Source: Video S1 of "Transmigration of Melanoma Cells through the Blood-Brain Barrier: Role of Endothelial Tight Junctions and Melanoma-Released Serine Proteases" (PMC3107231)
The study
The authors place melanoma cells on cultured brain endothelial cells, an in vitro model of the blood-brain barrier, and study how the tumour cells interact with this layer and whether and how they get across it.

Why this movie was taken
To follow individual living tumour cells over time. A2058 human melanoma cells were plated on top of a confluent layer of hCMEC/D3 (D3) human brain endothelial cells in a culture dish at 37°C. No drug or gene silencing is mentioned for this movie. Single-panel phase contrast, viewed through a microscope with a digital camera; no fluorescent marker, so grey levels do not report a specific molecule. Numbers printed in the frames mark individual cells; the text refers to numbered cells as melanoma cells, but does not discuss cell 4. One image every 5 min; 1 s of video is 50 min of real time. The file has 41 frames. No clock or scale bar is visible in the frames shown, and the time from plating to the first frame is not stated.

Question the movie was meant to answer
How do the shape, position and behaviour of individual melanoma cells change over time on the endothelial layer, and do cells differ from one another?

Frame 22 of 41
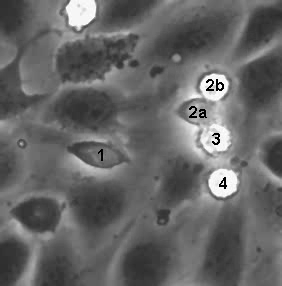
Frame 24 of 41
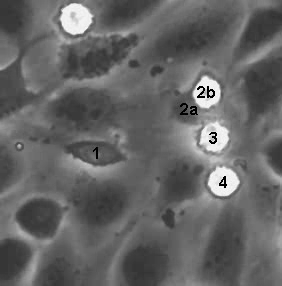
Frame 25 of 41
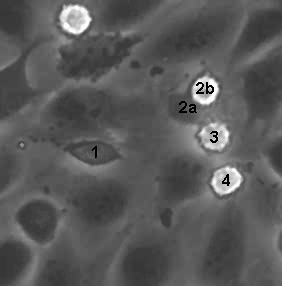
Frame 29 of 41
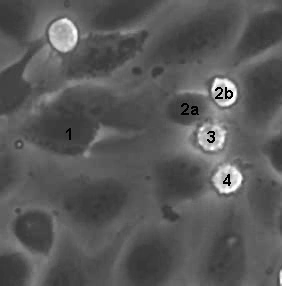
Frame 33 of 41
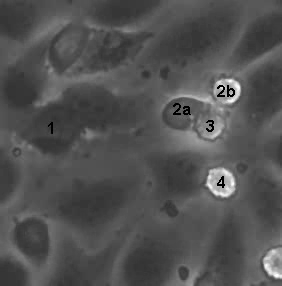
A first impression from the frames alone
Cell 1 disappears through a small rounded remnant while a sharp-edged dark area appears beside it, as if emptying through a narrow opening or being covered by its neighbour. Seen: the spindle shortens over frames 25-27. At frame 28 only a small rounded remnant with a grey centre is left at the edge of a broad dark area, and by frame 29 the remnant is gone and the dark area has a new straight edge. This differs from 2a and 3, which flatten in place and lose their halo over their own footprint. Inference: the visible part shrinks while dark area is gained next to it, which would fit cell contents moving through a constriction into a part already spread in or below the layer. The neighbouring endothelial body also looks broader toward cell 1 in frames 26-29, so the endothelium may instead have advanced over the tumour cell. Phase contrast cannot tell these apart from very fast spreading on top, and the number could have been reassigned to a nearby body.

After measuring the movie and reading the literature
Melanoma cell shrinks into a neighbouring flat patch
In 2 of 6 followed cells, a melanoma cell on a layer of brain vessel cells shrank to a small knob while a dark flat patch grew to one side, and then crawled off flat; this looks like the cell draining sideways into a part already spread, but the movie cannot show whether that part is above, within or below the layer.

What cannot be tested comes first: these are unlabelled phase-contrast movies at 5-min intervals, so depth, a narrow opening and flow of contents are not shown. What can be tested is the shape change, and it is real.

Cell 1's outlined body falls from 678 to 295 px over frames 25-28 and is gone at 29, while dark area to one side grows from 981 to 2136 px and then stops growing. The remnant does not fade: its interior stays at 0.95-1.07 of background. The flank darkens from 0.82 to 0.66 while another endothelial cell stays at 0.73-0.74. Drift and exposure do not explain it. The vertical edge in frames 30-31 is partly a compression effect.

I then ran one tracker over six flattening events in both videos. Two shrink to a small remnant: S1 cell 1 (0.41 of its starting area) and S2 cell 3 (0.32), the latter with an off-centre dark patch growing from 92 to 1551 px. Four keep 0.87-1.05 of their area and darken in place. So the pattern repeats but is the minority, and the two cases differ: cell 1 was already a grey spindle, S2 cell 3 was still round and bright.

Afterwards cell 1 is a separate flat body that crawls left beside a separate neighbour, which argues against detachment. The neighbour's upper area shrinks and its nuclear region pales as the flank darkens, which argues against overgrowth as the main cause. Against my own reading: dark gain exceeds remnant loss, and identity at frame 28 rests partly on a label that the authors moved 19 px.

I favour one-sided entry, about 60%: a flat process spreads first and the body drains into it. Spreading on top of the layer remains open at about 25%.

The paper already names these cells as transmigrating in 15-30 min and moving beneath the layer. It groups both geometries together; none of its nine figures shows the live event. Its confocal figure places an A2058 cell basal to the junctions, but in a fixed rat sample. The nearest known work, on uveal melanoma, describes protrusions through a small opening that widens to cell size, flattening and later movement underneath. Breast cancer cells that darken in the same optics lie between, not under, endothelial cells in z sections, so 'beneath' should not be read from phase. What is left as new is a lateral geometry in 2 of 6 events, with its cause and mechanism untested.

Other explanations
1. One-sided spreading wholly on top of the layer (about 0.25). For: a thin cell is phase-dark at any depth. Against: paper Fig. 2 places a spread A2058 cell basal to ZO-1 at 5 h, but that is a fixed rat-endothelium sample, so it does not test this cell.
2. Endothelial neighbour covering cell 1 (about 0.1 as main cause; partial overlap plausible). For: the dark areas merge in frames 28-35. Against: the neighbour's upper area falls 1802 -> 1451 -> 1413 -> 1286 px in 26-29 and its nuclear region pales; two bodies separate by 38.
3. Detachment plus relabelling (about 0.03). For: the 19-px label jump. Against: the remnant sits at the patch edge in 28 and an additional flat body remains.
4. Exposure, drift, splice or codec (about 0.02). Against: the controls in checks. It does explain the vertical edge in 30-31.

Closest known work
Nearest: PMC4266671 (opened). Uveal melanoma cells on dermal endothelium: a small junction opening appears, protrusions pass through to the substrate, the opening expands to the size of the cell, the cell flattens and later moves under the layer. Same: process first, body later, then crawling. Differs: labelled cells and junctions; the cell centres itself over the opening, and no side-displaced shrinking remnant is described in the text read. Left as new: only that lateral geometry, in 2 of 6 unlabelled events.
PMC4183660 (opened in passages): phase-bright to dark over 40-60 min in breast cancer cells; a ~2 um2 junction hole enlarges; z sections place cells between, not under, endothelial cells. This weakens any 'beneath' reading from phase alone. A375 melanoma was scored for incorporation.
PMC10605101 (opened in passages): mouse melanoma intercalates at junctions in 30-60 min.
PMC6433661 (opened in passages): same group, electron microscopy, melanoma mainly paracellular.
PMC3933692 (opened in passages): breast cancer crossing single endothelial cells through a myosin-ringed pore, often with a gap around the cell.
PMC8437435 (abstract only): neutrophils move under asymmetric endothelial flaps.

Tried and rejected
- Area balance as a test of transfer: it fails as a balance (1155 px gained, 678 lost) and thickness is unknown.
- Straight edge as a sign of a cut or junction: rejected for frames 30-31, on the compression grid.
- Uniqueness to cell 1: rejected, S2 cell 3 repeats it. Generality: rejected, 4 of 6 events do not.
- Gradient edge tracker in frames 28-29 locked onto the label; not used.
- S2 fixed-box dark counts after frame 46 fall as the cell leaves the box; not used.
- Tracker outlines of 2a frames 21-22 and upper-left frame 35 are wrong in the overlay; not used for ratios.
- Frames 20-24 as dark baseline: rejected, exposure changes.

